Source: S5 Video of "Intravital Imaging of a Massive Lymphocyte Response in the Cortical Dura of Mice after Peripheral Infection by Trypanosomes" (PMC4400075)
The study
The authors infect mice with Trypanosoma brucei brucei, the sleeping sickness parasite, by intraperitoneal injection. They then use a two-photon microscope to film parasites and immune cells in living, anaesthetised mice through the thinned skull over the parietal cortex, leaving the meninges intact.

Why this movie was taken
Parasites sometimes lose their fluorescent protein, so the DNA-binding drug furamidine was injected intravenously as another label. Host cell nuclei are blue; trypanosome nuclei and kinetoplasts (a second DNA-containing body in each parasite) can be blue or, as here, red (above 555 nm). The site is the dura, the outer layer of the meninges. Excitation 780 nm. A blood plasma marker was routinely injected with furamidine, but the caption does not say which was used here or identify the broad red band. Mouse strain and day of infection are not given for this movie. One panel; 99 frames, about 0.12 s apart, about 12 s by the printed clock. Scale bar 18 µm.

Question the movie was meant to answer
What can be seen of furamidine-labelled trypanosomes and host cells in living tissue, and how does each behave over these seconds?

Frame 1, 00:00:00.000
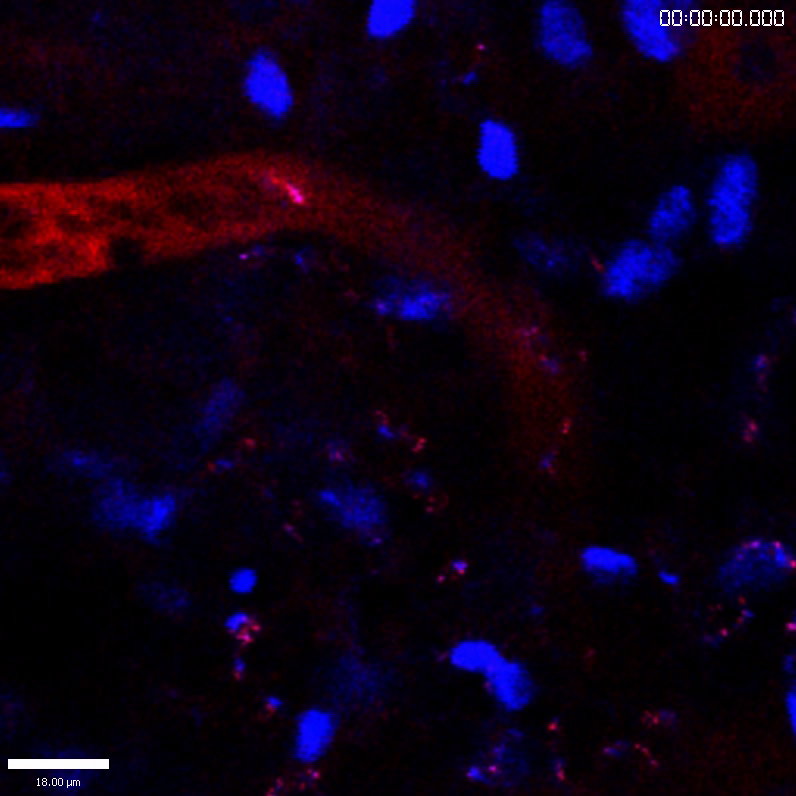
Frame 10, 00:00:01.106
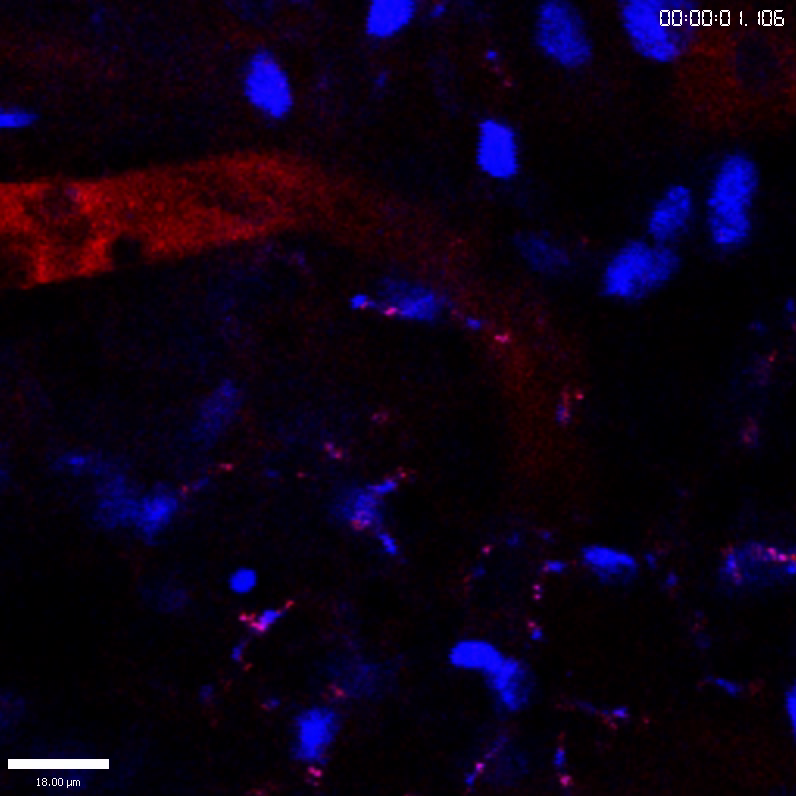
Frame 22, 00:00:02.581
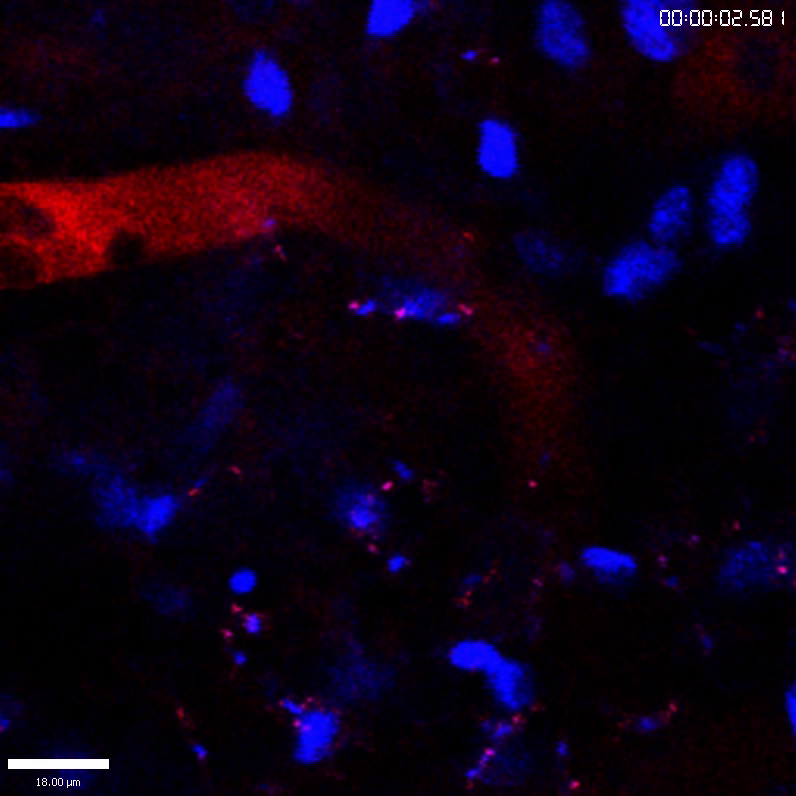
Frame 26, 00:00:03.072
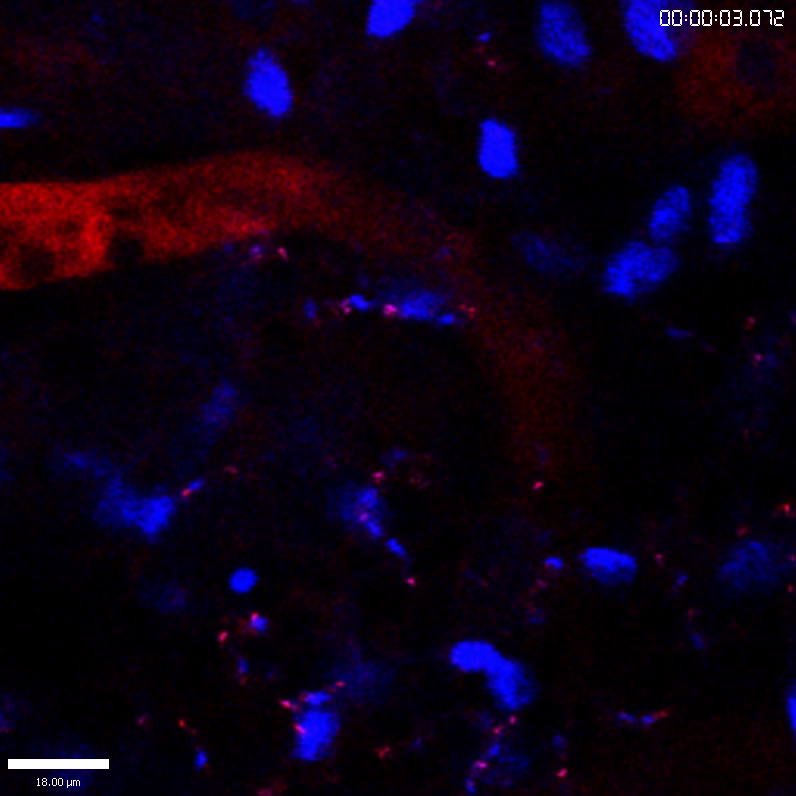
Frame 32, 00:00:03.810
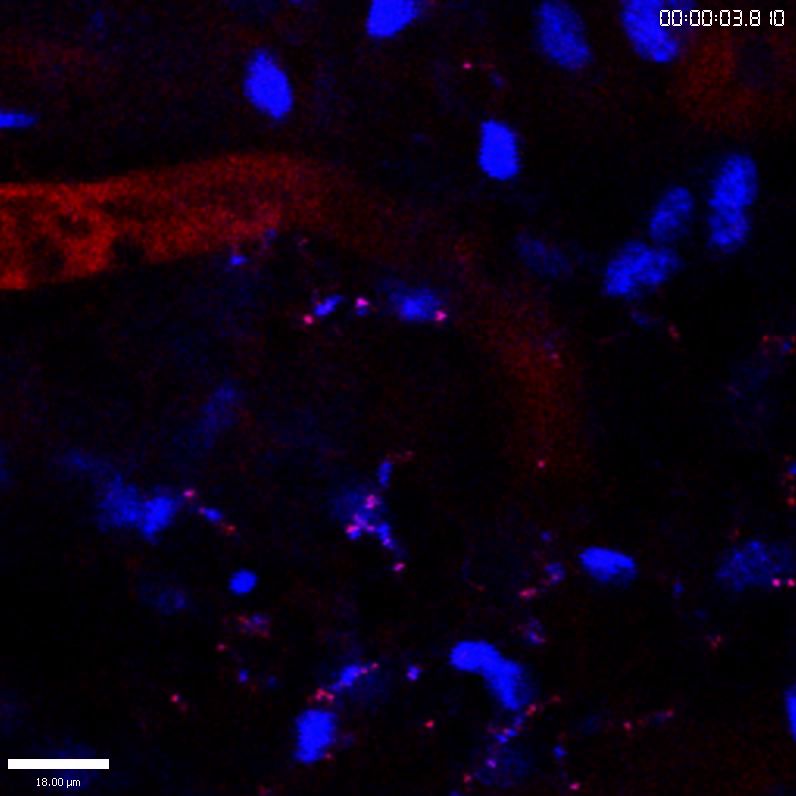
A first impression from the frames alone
Single parasites seem to carry a fixed long–short–long order of furamidine-labelled bodies, in tissue and probably in blood. Frames show: the parasite beside the irregular host nucleus keeps a short-wavelength body between two long-wavelength puncta through pivots, folds and runs (clear at frames 12, 26, 32, 83, 90), spanning about 7–10 µm when straight. A row with the same order and about 9 µm long appears over the plasma in frame 83, so the pattern is probably not a change acquired in tissue. Established: a non-dividing trypanosome has one nucleus and one kinetoplast, so a third body needs explaining; related diamidines enter acidic organelles, and the diamidine DAPI emits at longer wavelength when bound to polyphosphate, which acidocalcisomes contain. Inference: emission colour may report the binding substrate or local dye load, for example nucleus short, with kinetoplast and an acidocalcisome cluster long. The background says nuclei and kinetoplasts can both be either colour but does not explain a reproducible order within one cell. A dividing cell or two overlapping parasites remain alternatives.

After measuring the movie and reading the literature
Labelled parasites show extra red dots around nucleus
In a living mouse, a drug that lights up DNA also shows extra red dots on both sides of a blue body, probably the nucleus, in a few swimming sleeping-sickness parasites, perhaps because the drug also collects in the acidic granules it is known to enter.

A non-dividing trypanosome has two DNA bodies, a nucleus and a kinetoplast. The first reader thought single parasites carried three furamidine-labelled bodies in a fixed red-blue-red order. The identity of any extra body cannot be tested here: there is no organelle marker, no spectrum and no comparable movie.

The general rule fails. Beside the irregular host nucleus, the reader's main cell shows one assignable blue and one red body, and their order reverses between frames 24 and 25. Of 821 elongated blue body-frames, 493 have no red at either end and only 42 have it at both, exactly what independent occupancy predicts. By moving track, 22 of 61 are flanked at least once against 13 after shuffling, but at three or more frames the count, 8 of 61, does not exceed the shuffle maximum of 8. Crowding makes false triplets, and only five tracks, picked afterwards, stand clear of their own shuffle.

A narrower claim stands. One parasite, followed for 24 frames, has a bright red-and-blue body 6.4 um from a blue nucleus-like body, an extra punctum on that side in 24/24 frames and red on the opposite side in 21/24: at least four labelled bodies in 21/24 frames of one bending cell. A second cell, near the vessel bend, is red-blue-red in four measured frames, about 9 um long. Across the field, double-ended blue bodies are about three times commoner than after shuffling (42 against 13). In the vessel there is one such row in one frame, too little to say the pattern arises before tissue entry.

My preferred reading, about 0.65 for the best cell, is nucleus, kinetoplast and drug in small non-DNA organelles, acidocalcisomes being most likely (0.5). Division would not place red on both sides of one nucleus. Swallowed plasma dye may explain dots between kinetoplast and nucleus, less easily those beyond. Overlap of cells remains possible. Display clipping makes colours semi-quantitative.

The paper reports variable blue or red labelling, suggests abnormal pH, and says no parasite had more than two labelled DNA concentrations. Fig 3C-D and S4 show no clear triplet. The nearest paper I opened says this drug enters trypanosome acidocalcisomes and shifts from blue to yellow, citing work I could not open; related diamidines label dispersed bodies. What is left as new is a view of this in a few swimming parasites: a caution for reading the label, not a new phenomenon.

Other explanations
Overlapping parasites (about 0.15 for the best cell, likely for many crowded tracks): shuffles in crowds give as many flanked frames as seen; against it in the best cell, the bodies bend together with stable spacing for 24 frames. Endocytosed plasma marker (about 0.15 as a contributor): shares the red channel and could fill endosomes between kinetoplast and nucleus (established biology); explains far-side dots and their blue signal poorly. Dividing cell (about 0.05): two kinetoplasts would lie on the same side of the nucleus, or two nuclei would show. Paper's reading, red DNA from abnormal pH: fits a red kinetoplast, not a blue nucleus with extra red dots; pH itself untested. Noise or speckle: against by shuffle (42 vs 13) and 24-frame persistence; faint dot clouds elsewhere (e.g. frame 24) may be noise. Channel offset: red lies on both sides at once, against.

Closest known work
Nearest opened: PMC2689252: same drug; 465 to 558 nm shift in Plasmodium, attributed to possible high concentration; cites Mathis 2006 for the same shift and acidocalcisome localisation in trypanosomes. Differs: in vitro, no colour order within a cell. PMC3957857 (opened): related diamidines stain kinetoplast and dispersed bodies, possibly acidocalcisomes, and a red possible lysosome; differs in drug, no nuclear staining, ex vivo. PMC3749981 (opened): DB75 in vivo, 'only the nucleus and kinetoplast' at 25 min. PMC5595162 (opened): protocol. Mathis 2006 PMC1479144 and 2007 PMC1932548: tried, unavailable, may already show the pattern. Left as new: only the view of the dots flanking a blue nucleus in a swimming parasite in vivo, in very few cells.

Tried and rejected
Obligatory triplet: rejected. Reader's host-nucleus cell: rejected. Cell-level prevalence: attempted by linking; 22/61 vs 13.1 at 1 frame, but 8/61 vs maximum shuffle 8 at 3 frames, so a general rule is not supported. Angle test: only a modest opposite-side peak. Low-threshold red peaks in plasma: about 20 per frame, useless. S3 as control: not usable. S4 shows host labelling only.

